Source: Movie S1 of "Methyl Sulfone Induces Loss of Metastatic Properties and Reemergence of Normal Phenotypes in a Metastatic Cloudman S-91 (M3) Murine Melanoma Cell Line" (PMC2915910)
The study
The authors grow Cloudman S-91 (sub-clone M3) metastatic mouse melanoma cells in culture with or without methyl sulfone, a small molecule related to DMSO, and examine growth, movement, shape and other cell behaviours.

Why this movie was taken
It is the treated half of a pair; Movie S2 shows the cells without the compound. Cells were plated on 35 mm dishes in RPMI medium; after 24 hours the medium was replaced with RPMI containing 200 mM methyl sulfone, and the cells were filmed once confluent. The exact day is not given for this movie; the related figure follows cultures for 4 days. Single panel, phase contrast, 10x objective, 37°C, no fluorescent marker; grey levels are optical contrast only. The methods describe 10 min series at 1 frame per 5 s, but timing is not stated for this file, and some frames are repeats. No clock or scale bar is printed.

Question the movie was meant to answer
How do melanoma cells in a crowded culture with methyl sulfone behave, in shape, movement and dealings with their neighbours?

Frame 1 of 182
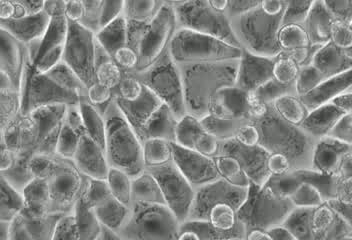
These are Cloudman S-91 M3 cells, a metastatic mouse melanoma line descended from pigment-making melanocytes. Normal melanocytes are held in check by adhesion to neighbouring cells and matrix, whereas malignant melanoma cells typically loosen those controls, keep dividing when crowded, migrate and pile over one another. Shape and movement depend on the actin and microtubule cytoskeleton, matrix adhesions and cell-cell contacts. The experiment asks whether 200 mM methyl sulfone changes how crowded cells use that machinery: whether they stay put and respect neighbours, or keep ruffling, crawling and overlapping.

At the start, the cells form an almost gap-free sheet, and most are spread and polygonal or broadly spindle-shaped, pressed against neighbours along phase-bright borders. Those borders show close apposition, but phase contrast cannot show whether adherens junctions have formed. Several cells are large and flat, with granules around the nucleus that could be melanosomes, lysosomes or other vesicles. Scattered round, refractile cells sit among or on top of the sheet; they may be mitotic, weakly attached or dying, and one still image cannot separate these. The sheet is therefore crowded but not uniformly flat. Movement, and any effect of the compound, cannot be judged yet; the latter needs the untreated movie.

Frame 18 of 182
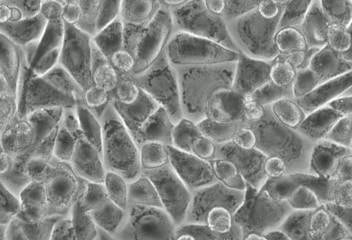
The sheet is holding its arrangement: over this interval the cells neither exchange neighbours nor open gaps, and their shared borders keep the same corners and angles. The whole field slides slightly together, which is stage drift rather than collective migration. The teardrop-shaped cell, its squarish neighbour and the small spindle cell beneath them keep their outlines, with no clear ruffle or protrusion pushing across a border. Adhesion to the dish and crowding probably balance actin-driven pushing and contraction here, though phase contrast shows neither force nor junctions.

The rounded cells also keep their places relative to the sheet, so they are probably attached or lodged there rather than floating freely. None visibly divides, blebs violently or flattens, so their state remains unresolved. Each recorded image is shown about three times, so only about six distinct images have passed. If the described 5 s spacing applies to those images, this is about half a minute, too short for slow crawling to show, so the stillness cannot yet be credited to methyl sulfone.

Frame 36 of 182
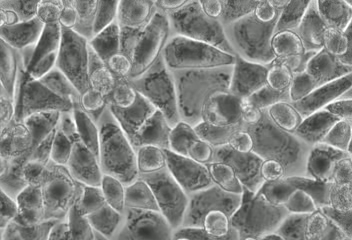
The cells still hold their places in the sheet: the teardrop-shaped cell, the squarish cell beside it and the spindle cell below keep the same neighbours and borders, and no gap opens. The jagged, phase-bright seam just above the squarish cell also persists without advancing as a ruffle, so it looks more like a stable overlap or a set of retraction fibres than an active leading edge, though phase contrast cannot decide.

The squarish cell keeps its outline, so its cortex is not visibly tightening. Its granules stand out slightly more, but contrast rises gently across the whole sheet at the same time, which points to a slow focus shift rather than to a response of this cell. Inside the teardrop cell, the dark cluster stays toward its narrow end. Near the centre of the sheet, a large rounded cell with a dark mass and a bright crescent overlaps a flat cell, beside an irregular refractile cluster; both keep their general form so far. The rounded cells neither divide nor spread. These cells are therefore quiet over a short interval, which still does not show that methyl sulfone is responsible.

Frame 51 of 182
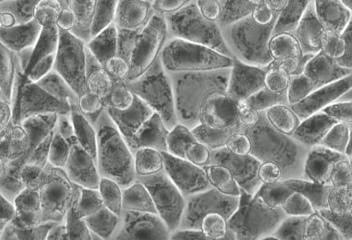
A small refractile cluster beside the large rounded cell is reorganising while the spread sheet stays settled. At first two irregular, bubbly lumps lay together; the upper one is now brighter and more compact, and the lower one is becoming a paler disc with a clearer edge. Such regrouping could be blebs or fragments of a dying cell rounding up, though a living cell drawing in its protrusions could look similar, and nothing here reports death. The large rounded cell next to it keeps its dark mass, while its bright crescent thickens along the upper edge, perhaps an early change in a bleb or fluid-filled space.

The squarish cell does not round up: its sides stay where they were to within the resolution of the movie, and only its granules look coarser. Granules and borders gain contrast over the whole field together, so slow focus drift probably explains most of this. The teardrop cell's dark material stays at its narrow end, and the jagged seam changes its teeth slightly without advancing. Elsewhere the cells keep their neighbours and no gap opens.

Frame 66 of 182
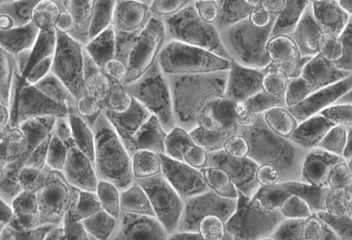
The sheet remains settled, and the clearest change continues in the refractile cluster beside the large rounded cell. Its upper part is now a compact bright body, and its lower part a paler, ring-edged sphere, so one irregular mass is resolving into two rounded pieces. That fits membrane-bound blebs or fragments rounding under surface tension, though phase contrast cannot say whether the cell is dying. In the large rounded cell, the bright crescent spreads upward and fades while faint arcs appear outside it, perhaps a thin membrane beginning to bulge over the flat neighbour; out-of-focus fringes may add to the arcs.

The squarish cell keeps the same outline in its slot, with no sign of mitotic entry or detachment. Its granules, the teardrop cell's dark bands and a small granule in the triangular cell below all look crisper or brighter. Because these unconnected cells sharpen together and gradually, slow focus drift explains this better than organelle transport. The jagged seam does not advance, and the clustered round cells stay lodged without dividing or spreading. Whether methyl sulfone promotes this calm still needs the untreated movie.

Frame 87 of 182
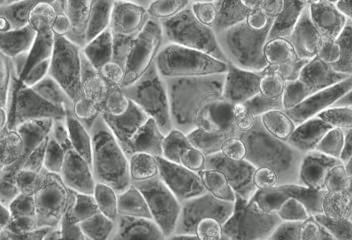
The sheet stays mechanically settled: cells keep their neighbours, shared corners and borders, no gap opens, and no lamellipodium pushes over an adjacent cell. The squarish cell keeps its slot and its bluntly cornered outline. The jagged seam is still in place, so it continues to look like a stable overlap or retraction fibres.

The large rounded cell near the centre is remodelling. Its dark mass, wedge-like at first, is becoming rounder and darker, while the bright crescent gives way to arcs extending above it over the flat cell. This could be a bleb or fluid-filled space enlarging and squeezing the denser part of the cell aside, though phase contrast cannot identify either compartment. Beside it, the bright body and the paler sphere stay together, the bright one more compact.

Granules in the squarish cell look coarser, and the triangular cell's granule is brighter than before, but contrast has risen across the field, so focus drift probably accounts for much of this. About 29 distinct images have passed; at the described 5 s spacing that is only about two and a half minutes, too short to show slow crawling. The untreated cells are needed to attribute this calm to methyl sulfone.

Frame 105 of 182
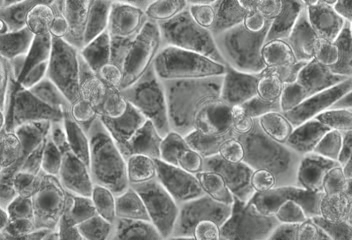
The sheet again stays in place: the cells keep their neighbours, corners and shared borders, and no gap or advancing lamellipodium appears. The whole field drifts steadily in one direction, which is stage movement, not migration. The jagged seam keeps its position and general form, further favouring a stable overlap or retraction fibres over an active ruffle.

In the large rounded cell, arcs now stand clear of the old crescent and reach farther over the flat neighbour, while the dark mass is darker and rounder than at the start. A slowly growing bleb or vacuole would give this picture, although focus fringes blur the exact edge. Its bright companion has become a compact, nearly round body next to the paler sphere, consistent with blebs or fragments rounding up.

The squarish cell remains bluntly cornered in its slot. Its coarse granules and bright lower rim, and the bright granule fixed in the triangular cell, look crisp because field contrast is still high. The granule stays in one spot, so there is no sign of transport. The teardrop cell's dark bands stay at its narrow end. The other rounded cells remain lodged, with none visibly dividing or respreading.

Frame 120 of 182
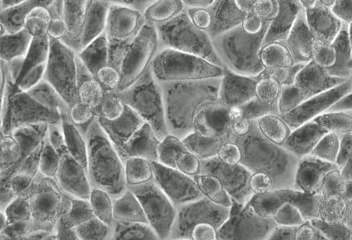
The large rounded cell carries on remodelling through a change of focus that affects every other cell. Its outer arc now stands as a clear dome over the flat neighbour, and its dark mass has rounded further. The bright body and the paler sphere beside it also keep their separate, rounded forms. A bulging bleb or an expanding fluid-filled space remains the likeliest reading.

At frame 120 the squarish cell loses its coarse dark granule cluster and bright lower rim, the teardrop cell's bands become a looser granular patch, the triangular cell's granule dims, and several round cells change their internal pattern, all in one step. Contrast drops across the sheet at the same moment and the cells partly regain their earlier look, so refocusing is the likeliest cause, not a shared response; these are not organelle movements. The field also shifts farther than usual at frames 108 and 120, so the stage may have been nudged or a little time skipped.

The spread cells keep their neighbours and borders, with no ruffle or gap. This supports a stably attached sheet over the recorded time, without showing that methyl sulfone causes it.

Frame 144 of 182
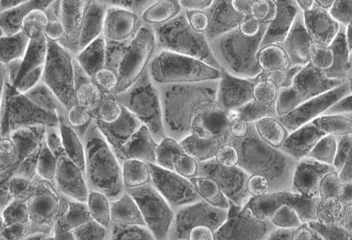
The large rounded cell now shows a stable two-part form: a thin-edged dome raised over the flat neighbour, and beneath it a dark, nearly circular mass that was wedge-shaped at the start. The dome's top lies roughly a fifth of the cell's width beyond the original crescent. Fluid entering a bleb or vacuole while the denser cell body contracts would produce this, but contraction of the cell within a fixed outline could look similar. The neighbouring bright body and smooth-edged sphere stay separate and round.

In a lens-shaped cell below them, the round body at one end is becoming more distinct from the paler tail, with a rounder lower end and a clearer bright rim. It may be one cell drawing its body together, or a round cell overlapping a flat one.

The squarish cell's centre, the teardrop cell's bands and the triangular cell's granule sharpen a little again, together with the rest of the field, so they probably report slow focus drift. Their outlines and neighbours do not change. No spread cell visibly crawls, divides or pushes a lamellipodium over its neighbour.

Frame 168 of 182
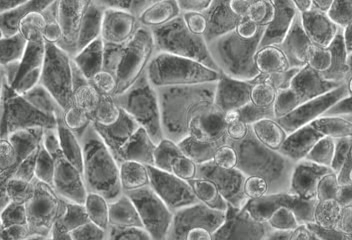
The sheet remains anchored: spread cells keep their neighbours, corners and borders while the whole field drifts together, more slowly than at first. The teardrop cell's dark bands stay at its narrow end, and the squarish cell keeps its outline, with granules that mostly follow the changing focus.

The lens-shaped cell changes most clearly in shape. Its body has become a compact, round form with a continuous bright rim, set off from the paler tail. This fits a cell body rounding up within its old outline, perhaps as its cortex tightens or its adhesions loosen; mitosis, early detachment and overlap by another cell cannot be separated here. The large rounded cell keeps its raised dome, and its dark mass is slightly smaller than it was around frame 144.

A small round cell beside the large flat cell holds a few refractile particles against one side. They keep the same arrangement from image to image, so they look fixed in the cytoplasm or against the cell edge rather than jittering freely in fluid. No cell visibly divides, crawls or respreads, and methyl sulfone's role still rests on the untreated movie.

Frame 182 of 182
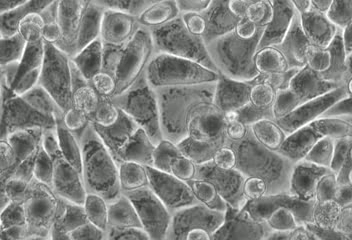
The sheet ends with spread cells holding their neighbours and main borders, but one contact changes. The jagged seam above the squarish cell parts near its middle: a small gap opened by about frame 173, and one free end now curls into a short hook. A retracting membrane fold or retraction fibre letting go would explain this; it is local, and neither cell advances over the other.

The lens-shaped cell's body stays round and bright-rimmed, and the large rounded cell keeps its dome above a compact, nearly circular dark mass. At frame 174 the squarish cell's centre, the teardrop cell's bands and the grainy round cell change together while contrast drops across the field, as at frame 120, so this is probably a second refocus rather than a shared response. The refractile particles in the small round cell blur at the same moment and need no movement of their own.

The movie therefore shows crowded melanoma cells that keep their places and do not visibly crawl or divide, while a few rounded cells and one contact remodel. That fits restrained motility, but the recorded time is unknown and probably short, and only comparison with untreated cells could link the calm to methyl sulfone.

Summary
Confluent melanoma cells are held by adhesion to the dish and by crowding, while a few cells remodel within the fixed sheet. From frame 1 to 182, the spread polygonal and spindle cells kept their neighbours, corners and main borders. None visibly crawled, divided or pushed a lamellipodium over another cell, and the steady one-way displacement of the field was stage drift. The main changes were local: a large rounded cell raised a thin-edged dome while its dark mass became rounder, the refractile cluster beside it resolved into two round bodies, a lens-shaped cell's body rounded up (about 134–182), and the jagged seam parted in the middle (about 170–182).

The simultaneous changes in many cells at frames 120 and 174 are probably refocusing: contrast rises slowly across the whole field, then drops abruptly at each. Much of the apparent granule regrouping in the squarish and teardrop cells follows that cycle. There is no clock. Each image is shown about three times, so the movie holds about 60 distinct images, about 5 minutes if the described 5 s spacing applies, which is not stated for this file.

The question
The movie answers partly. In crowded culture with methyl sulfone, most cells are flat, tightly apposed and stationary; after allowing for drift, frames 1, 51, 87, 144 and 182 show the same neighbourhoods. In Movie S2, without the compound, the cells are more spindle-shaped, overlap more and change places. Over about 60 distinct images, small patches of that culture typically move three to four times as far as here, and about 40% can no longer be matched, against none here. This fits restrained motility with methyl sulfone, but it is one field per condition, and image spacing and density may differ. A later study by the same group also reports contact inhibition of M3 cells with methyl sulfone and a mat of overlapping cells without it [PMC4633041]. The order here is incomplete, because rounded cells persist on or among the spread cells. Phase contrast cannot show whether junctions matured, or whether rounded cells are mitotic, dying or weakly attached, and the recording may be too short to exclude slow migration or measure division.

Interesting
1. A large rounded cell overlapping a flat cell near the centre changes throughout: its bright crescent gives way to a dome that rises by roughly a fifth of the cell's width, and its dark mass turns from a wedge into a near-circle. Both trends pass through the refocusing without reversing, so the change is fairly certain; the cause is not. It may contain a fluid-filled vacuole or carry a large bleb. Fluid-uptake dextran, membrane and actin labels, and z-stacks could distinguish these.

2. Beside it, an irregular refractile cluster begins to resolve by about frame 50 and stays a bright body and a smooth-edged sphere to the end. This could be blebs or fragments of a dying cell rounding up; the change is real, but confidence in death is low. Annexin V, a caspase reporter and propidium iodide would test it.

3. Several round cells appear inside the outlines of other cells and remain there, including one near the lower edge; the lens-shaped cell also comes to show a round body within its outline. They could lie on top, be engulfed (cell-in-cell) or, in the lens-shaped cell, be its own body contracting; overlap is the simpler guess for the others. Confocal stacks with two differently labelled populations and a lysosome marker would decide, and counts with and without methyl sulfone would test its influence.

